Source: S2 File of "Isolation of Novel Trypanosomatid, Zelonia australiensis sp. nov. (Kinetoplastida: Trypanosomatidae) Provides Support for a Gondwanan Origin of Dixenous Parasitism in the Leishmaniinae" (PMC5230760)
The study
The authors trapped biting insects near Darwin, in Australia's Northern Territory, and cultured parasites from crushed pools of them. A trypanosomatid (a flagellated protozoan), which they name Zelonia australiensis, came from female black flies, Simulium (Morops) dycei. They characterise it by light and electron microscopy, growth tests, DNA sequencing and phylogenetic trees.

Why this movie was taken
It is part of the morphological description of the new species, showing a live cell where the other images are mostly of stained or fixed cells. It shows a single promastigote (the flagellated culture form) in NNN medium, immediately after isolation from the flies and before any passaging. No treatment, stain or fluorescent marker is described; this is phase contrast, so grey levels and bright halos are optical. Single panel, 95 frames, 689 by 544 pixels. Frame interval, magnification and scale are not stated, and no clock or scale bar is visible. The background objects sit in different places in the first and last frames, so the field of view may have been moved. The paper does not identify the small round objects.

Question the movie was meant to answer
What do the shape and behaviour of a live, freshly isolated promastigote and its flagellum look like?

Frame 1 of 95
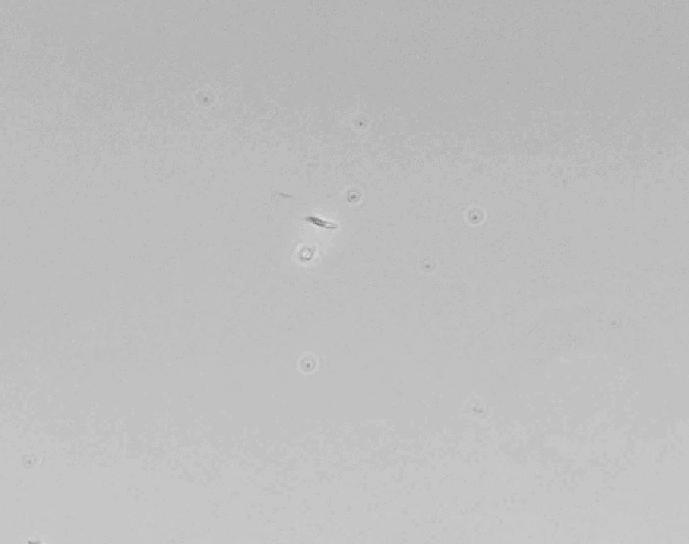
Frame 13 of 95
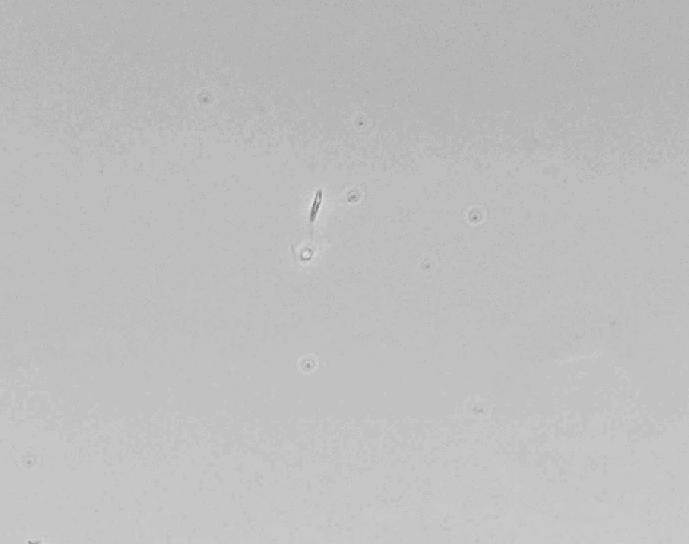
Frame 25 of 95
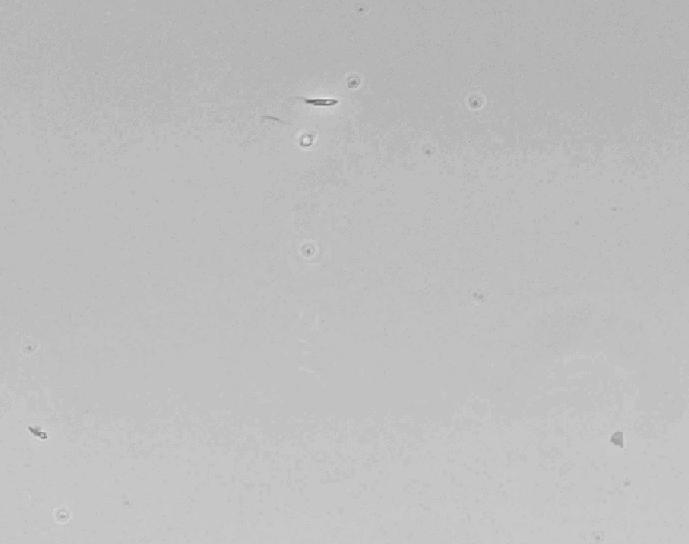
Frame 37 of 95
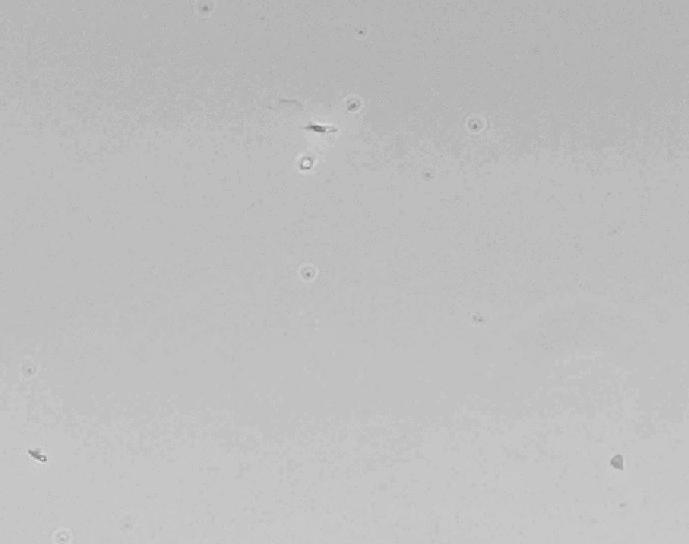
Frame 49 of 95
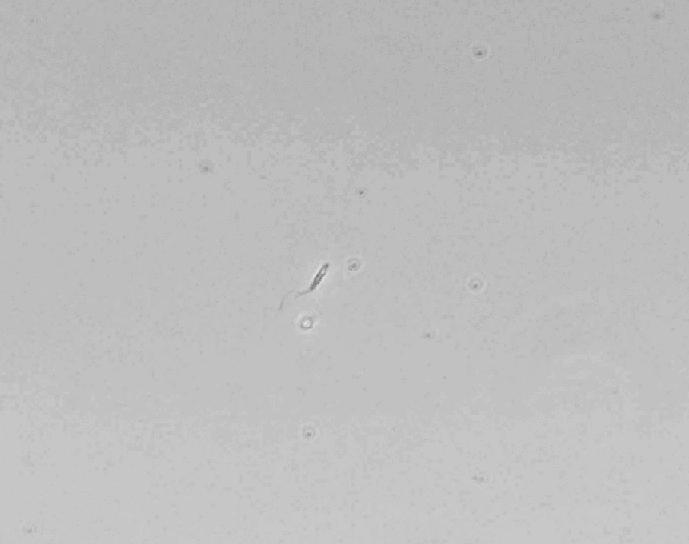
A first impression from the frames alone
The cell pivots about a nearly fixed point at its anterior end, not about its middle. Seen in frames: relative to the bright round body, the anterior body end stays within roughly a fifth to a quarter of a body length of one spot in most frames I compared by eye (1, 6, 9, 13, 17, 22, 43, 54, 58, 62), while the posterior sweeps through well over a quarter turn each way. The earlier notes followed the cell's centre, so its shifts of a third to half a body length may simply be the centre swinging around this point. Inference: the flagellar base or anterior tip may be tethered to glass or invisible material, which would explain vigorous beating without travel. Established knowledge: related trypanosomatids attach to insect gut through the flagellum, but nothing here shows such a junction. A long flagellum also moves a free swimmer's rotation centre toward its base, though that alone does not explain the lack of drift.

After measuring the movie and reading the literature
Beating parasite pivots on its front end
In the one cell filmed, a freshly isolated, hard-beating parasite swings for over half the movie around a nearly fixed point at its flagellum-bearing end, later turns about a point nearer its middle and then leaves, which fits a weak temporary hold near the base of the flagellum, although no attachment can be seen.

This is one cell in one movie, and the tests that would prove attachment (flow, non-stick glass, interference imaging) cannot be run here. What can be checked is the geometry.

I aligned every frame to a stationary bright body, checked against a second body, and tracked both cell ends. The hinge is real. In frames 1-54 the body sweeps through 142 degrees, yet the front end scatters by 2.9 px against 6.9 px for the centre and 15.4 px for the rear. The stillest point is 12% of a body length behind the front tip. All 40 overlapping 15-frame windows agree (0.10-0.20), and the fit recovers known pivots in synthetic data. A minimum projection shows the body as a fan radiating from one spot. The reader's range to frame 62 is too generous: in frames 55-64 the centre is as still as the front.

The movie then supplies its own comparison. In frames 65-79 the cell, flagellum still long and beating, turns through 285 degrees about a point 37% back. After frame 86 it leaves, apparently flagellum first, at 19-47 px per frame; while hinged its pivot drifted about 0.06 px per frame.

Could a free cell do this? Rarely, in a simple planar drag model: 5 of 1,921 free swimmers with large turns, and 13 of 5,605 under other drag settings, came near on pivot and residual; none of those 13 had a clear travelling wave. Against my reading, 2 of 1,358 high-drag swimmers nearly matched the still front end, and reciprocal flexing alone keeps a free cell in place. The model has no wall and no three-dimensional beat. The later pivot, 37%, is ordinary for a free cell.

I infer a temporary swivelling hold near the flagellum base in this cell. Whether it is adhesion by the cell or a snag in invisible material is untested. The loosening begins at a stage move (frames 54-55) across which the pivot shifted about 3 px, unlike three earlier moves, so a jolt may have caused it.

The source passages and Figs 2-4 do not mention attachment. The kind of event is known. Crithidia first contacts the surface by its anterior end near the flagellar pocket, and Leishmania on glass can attach and swim off again, 3 of 10 cells. Left as new are the genus and one measured hinge that is gradually lost while the flagellum stays long.

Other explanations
(1) Free cell flexing back and forth with little thrust, about 20%. For: nearly reciprocal model wags give residuals down to 0.04 L with little drift, and high flagellar drag moves the pivot forward. Against: such wags mostly pivot at about 0.42-0.46 L; the real flagellum shows curved travelling shapes. This, or an asymmetric reorienting beat, is the best reading of frames 65-79. (2) Front end snagged in invisible debris or gel, about 30%: the movie cannot separate this from adhesion. (3) Hold further out on the flagellum, under 5%: stillest point is inside the body outline and the flagellum sweeps widely. (4) Artefact of stage movement, segmentation or tilt, under 5%: two bodies agree, three of four stage moves leave the pivot in place, fit validated. But the fourth stage move coincides with the change, so the loosening could be provoked by it. (5) Pushing on the round body: unlikely, it lies about 37 px away.

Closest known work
Nearest: PMC11520290 (opened), Crithidia fasciculata in vitro; flagellar shortening was always preceded by sustained contact through the anterior end near the flagellar pocket. Same site; there the cells go on to shorten the flagellum, and I saw no pivot measurement or release of single cells in the passages read (one cell of an attached pair typically detaches). PMC10195081 (opened): Leishmania haptomonad-like adhesion on glass; early stages reversible, 3 of 10 cells detached and swam away; slower, and adhesion by a segment of the flagellum. PMC6333917 (opened): modelled Leishmania boundary approach, no tethered pivot in passages read. PMC5110981 (opened): flagellar waveform reversal, no tethering in passages read. Abstracts only: PMC7595685, asymmetric base-to-tip beat rotates Leishmania; PMC5680276, sperm tethered by the head rotate around the tether; PMC10957890 and PMC9229786, haptomonads in bees. Left as new: the genus, one measured hinge, and its gradual loss in one cell.

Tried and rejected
Mid-body pivot for frames 1-54 rejected (centre scatter 2.4 times the front's). Stage drift rejected. Segmentation bias rejected. A first small free-swimmer simulation was too narrow, so random searches with several drag settings were run; these weakened the 'impossible for a free cell' claim to 'rare'. Residual scatter and lack of drift do not by themselves separate held from free. Could not convert to micrometres or seconds. Frames 80-86 hard to interpret: flagellum out of focus.

